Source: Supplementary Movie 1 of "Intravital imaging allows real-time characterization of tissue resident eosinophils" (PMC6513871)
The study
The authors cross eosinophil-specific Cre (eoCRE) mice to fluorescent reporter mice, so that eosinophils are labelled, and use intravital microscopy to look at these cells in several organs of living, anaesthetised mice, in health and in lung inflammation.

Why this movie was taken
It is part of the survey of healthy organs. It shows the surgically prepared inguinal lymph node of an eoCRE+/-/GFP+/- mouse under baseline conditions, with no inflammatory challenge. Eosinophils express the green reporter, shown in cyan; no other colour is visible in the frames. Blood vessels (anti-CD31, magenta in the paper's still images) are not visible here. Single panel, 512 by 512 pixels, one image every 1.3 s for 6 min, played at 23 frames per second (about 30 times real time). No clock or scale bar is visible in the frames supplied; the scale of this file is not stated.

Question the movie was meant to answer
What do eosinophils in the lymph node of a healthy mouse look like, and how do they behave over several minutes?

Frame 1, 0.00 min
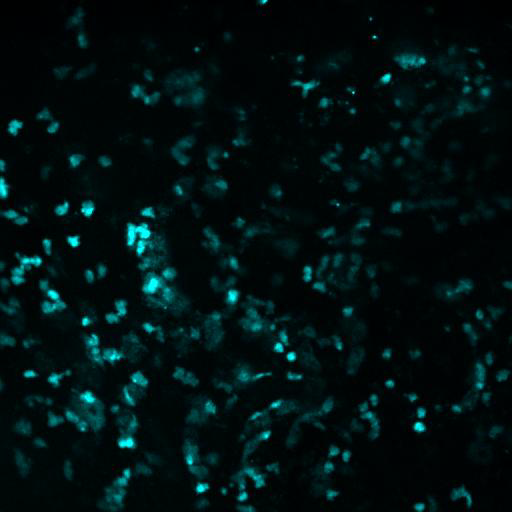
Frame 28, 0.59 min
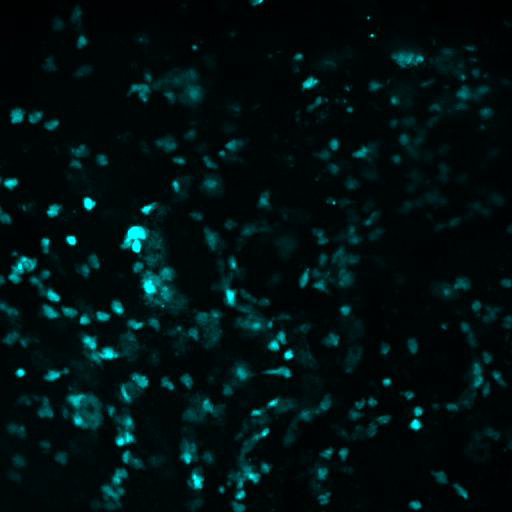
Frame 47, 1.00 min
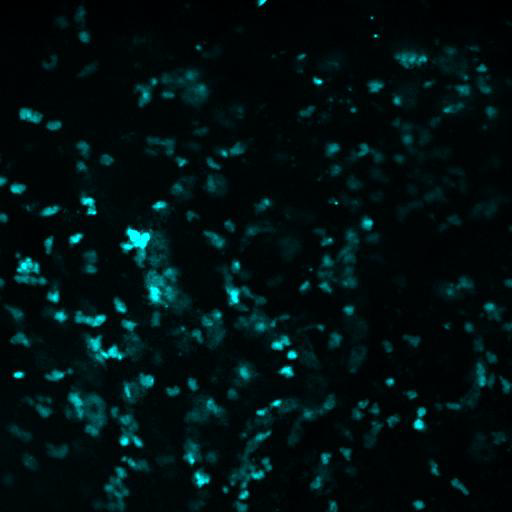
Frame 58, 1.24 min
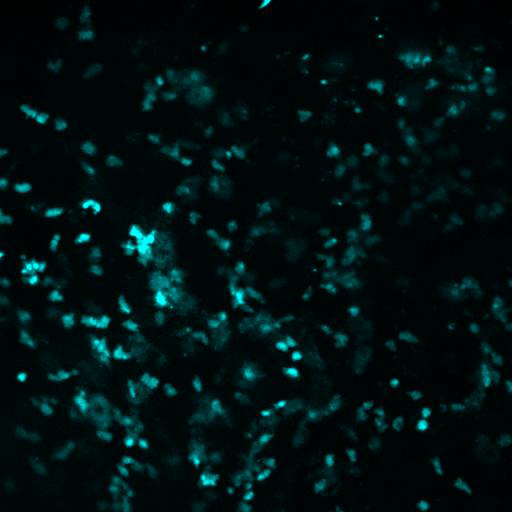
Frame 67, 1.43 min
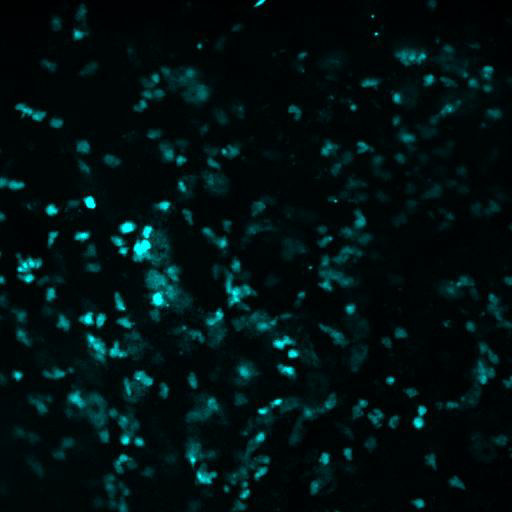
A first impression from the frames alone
A crawling eosinophil leaves behind a long-lived GFP-containing thread with swellings at its ends. Frames: the cell is tethered to a knob from the start. It opens into a loop near 1.9 min, draws out a strand while moving away, and detaches near 3.15 min. A curved thread about three cell widths long stays behind with a swelling at each end, then fades while holding its place for more than two minutes. Established elsewhere: migrating cells leave retraction fibres, some bearing migrasomes. Inference: this is a retraction fibre from an eosinophil in an unchallenged node, and a possible source of membrane or cytosol for neighbours. The sequence argues against a pre-existing stromal strand. Whether the thread is sealed and what the swellings are remains unknown.

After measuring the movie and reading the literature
Eosinophil appears to leave a thread behind
In a healthy mouse lymph node, one eosinophil stuck by its rear to a fixed spot pulled out a thread about 30 micrometres long and appeared to part from it, and the thread's middle faded over about a minute while a bead at each end stayed visible.

This rests on one thread in one movie, and the key step, true severance, cannot be tested: there is no depth information or membrane marker. Against displaced controls the thread's middle is clear from frame 128 to 204, about 1.2 min beyond the first neck, but not at or after the undisputed departure of the blob at frames 212-224. The fainter line to the end of the movie is seen only by eye.

What is seen is still distinctive. Among fast-crawling eosinophils, one is held by a stalk to a fixed knob from the first frame. After about 1.5 min it shows a central hole, stretches up and left, and narrows, until a curved thread joins the knob to the moving body. The thread is 25-33 um long and near the resolution limit in width (scale).

Did the cell make it? Registered to the knob, the left part of the track is dark until the cell extends over it. That rejects an already labelled strand there. The rest lay beneath the cell from the start and cannot be tested.

The separation is gradual. A neck forms at 3.15 min, the blob overlaps the end bead again near 4.1-4.3 min, and it leaves at 4.6-4.85 min. About 45% of the object's signal was lost before the neck, and the blob later brightens, so part of the cell may have been out of plane, or the blob may be a different cell.

The remnant drifts with the tissue and its ends move apart by 27%. Its middle loses about two thirds of its signal in 42 s without broadening, while the knob barely changes and the left bead keeps about three quarters by the end. Bleaching does not fit. Drainage or leakage is an inference; the beads widen slightly, so a focus change is not excluded, and some dimming preceded the neck.

The nearest known result opened is the detachment of elongated neutrophil uropods as trails; delayed tail detachment and deposited fragments occur in inflamed vessels. The paper's own lung eosinophil trails a similar process but keeps it attached and draws it back: 0 of 1 other movie shows shedding. For the node the authors mention only patrolling, and Fig. 2g omits this region.

Most likely this is a drawn-out eosinophil tail, probably shed: a single new case of known leukocyte behaviour. Nothing here identifies migrasomes or transfer to neighbours. Fast z-stacks with a membrane reporter would decide it.

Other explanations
1) Still one cell: most of it out of plane or joined by a part too thin to see, so no real shedding: about 0.25. For: early loss of about 45% of signal, an apparently single plane, blob overlapping the bead again, later brightening. Against: neck at frames 146-170, and the blob ends 21 px from the bead.
2) A thin sessile cell, or two bodies joined by a bridge, uncovered as an eosinophil moves off: about 0.1. For: knob present at frame 1; middle and right parts hidden under the cell. Against: left part dark, then lit progressively from the cell.
3) Pre-existing labelled strand: about 0.03. Against: same darkness; middle fades while the ends stay.
4) Display, compression or splicing artefact: about 0.02. Against: present over many frames, moves with tissue, above displaced controls at frames 128-204.
For the fading: drainage, leakage, stretching (27% is too little for the loss seen) or tilt out of focus. Bleaching is disfavoured.

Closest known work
Nearest: PMC7806483 (opened, passages), human neutrophils elongate uropods that detach as 'trails', integrin-dependent. Same sequence; differs in cell type, stimulation and being in vitro. It cites Lim 2015 and Hyun 2012 for in vivo precedent (not opened).
PMC6513871 (source, opened): lung eosinophils with long mobile processes. Same cell type; intravascular, attached, drawn back.
PMC10431918 (opened, passages): extravasating neutrophils in inflamed skin show delayed uropod detachment and elongation. Differs in cell type, inflammation, vessel wall.
PMC13694715 (opened, passages): neutrophil tethers and deposited fragments in inflamed venules. Differs likewise.
PMC11473597 (opened, passages): migrasome review; 'eosinophil' matched no passage.
Left as new: only the cell type and setting (eosinophil, unchallenged lymph node), n = 1, plus the unproven selective fading. Searches found no direct eosinophil match by title or opening.

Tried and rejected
Ridge-filter census flagged almost every cell. Low-percentile projections gave no trustworthy second thread. The first knob tracker slid onto the thread and was replaced by seeded tracking. Late width by column profile failed because of a passing cell. Whole-field drift differs by region, so positions were registered to the knob. Displaced controls before frame 128 and after about frame 220 are contaminated by cells, so they are uninformative rather than negative there. My earlier wording of one to three minutes of persistence was narrowed to about 1.2 min measured.

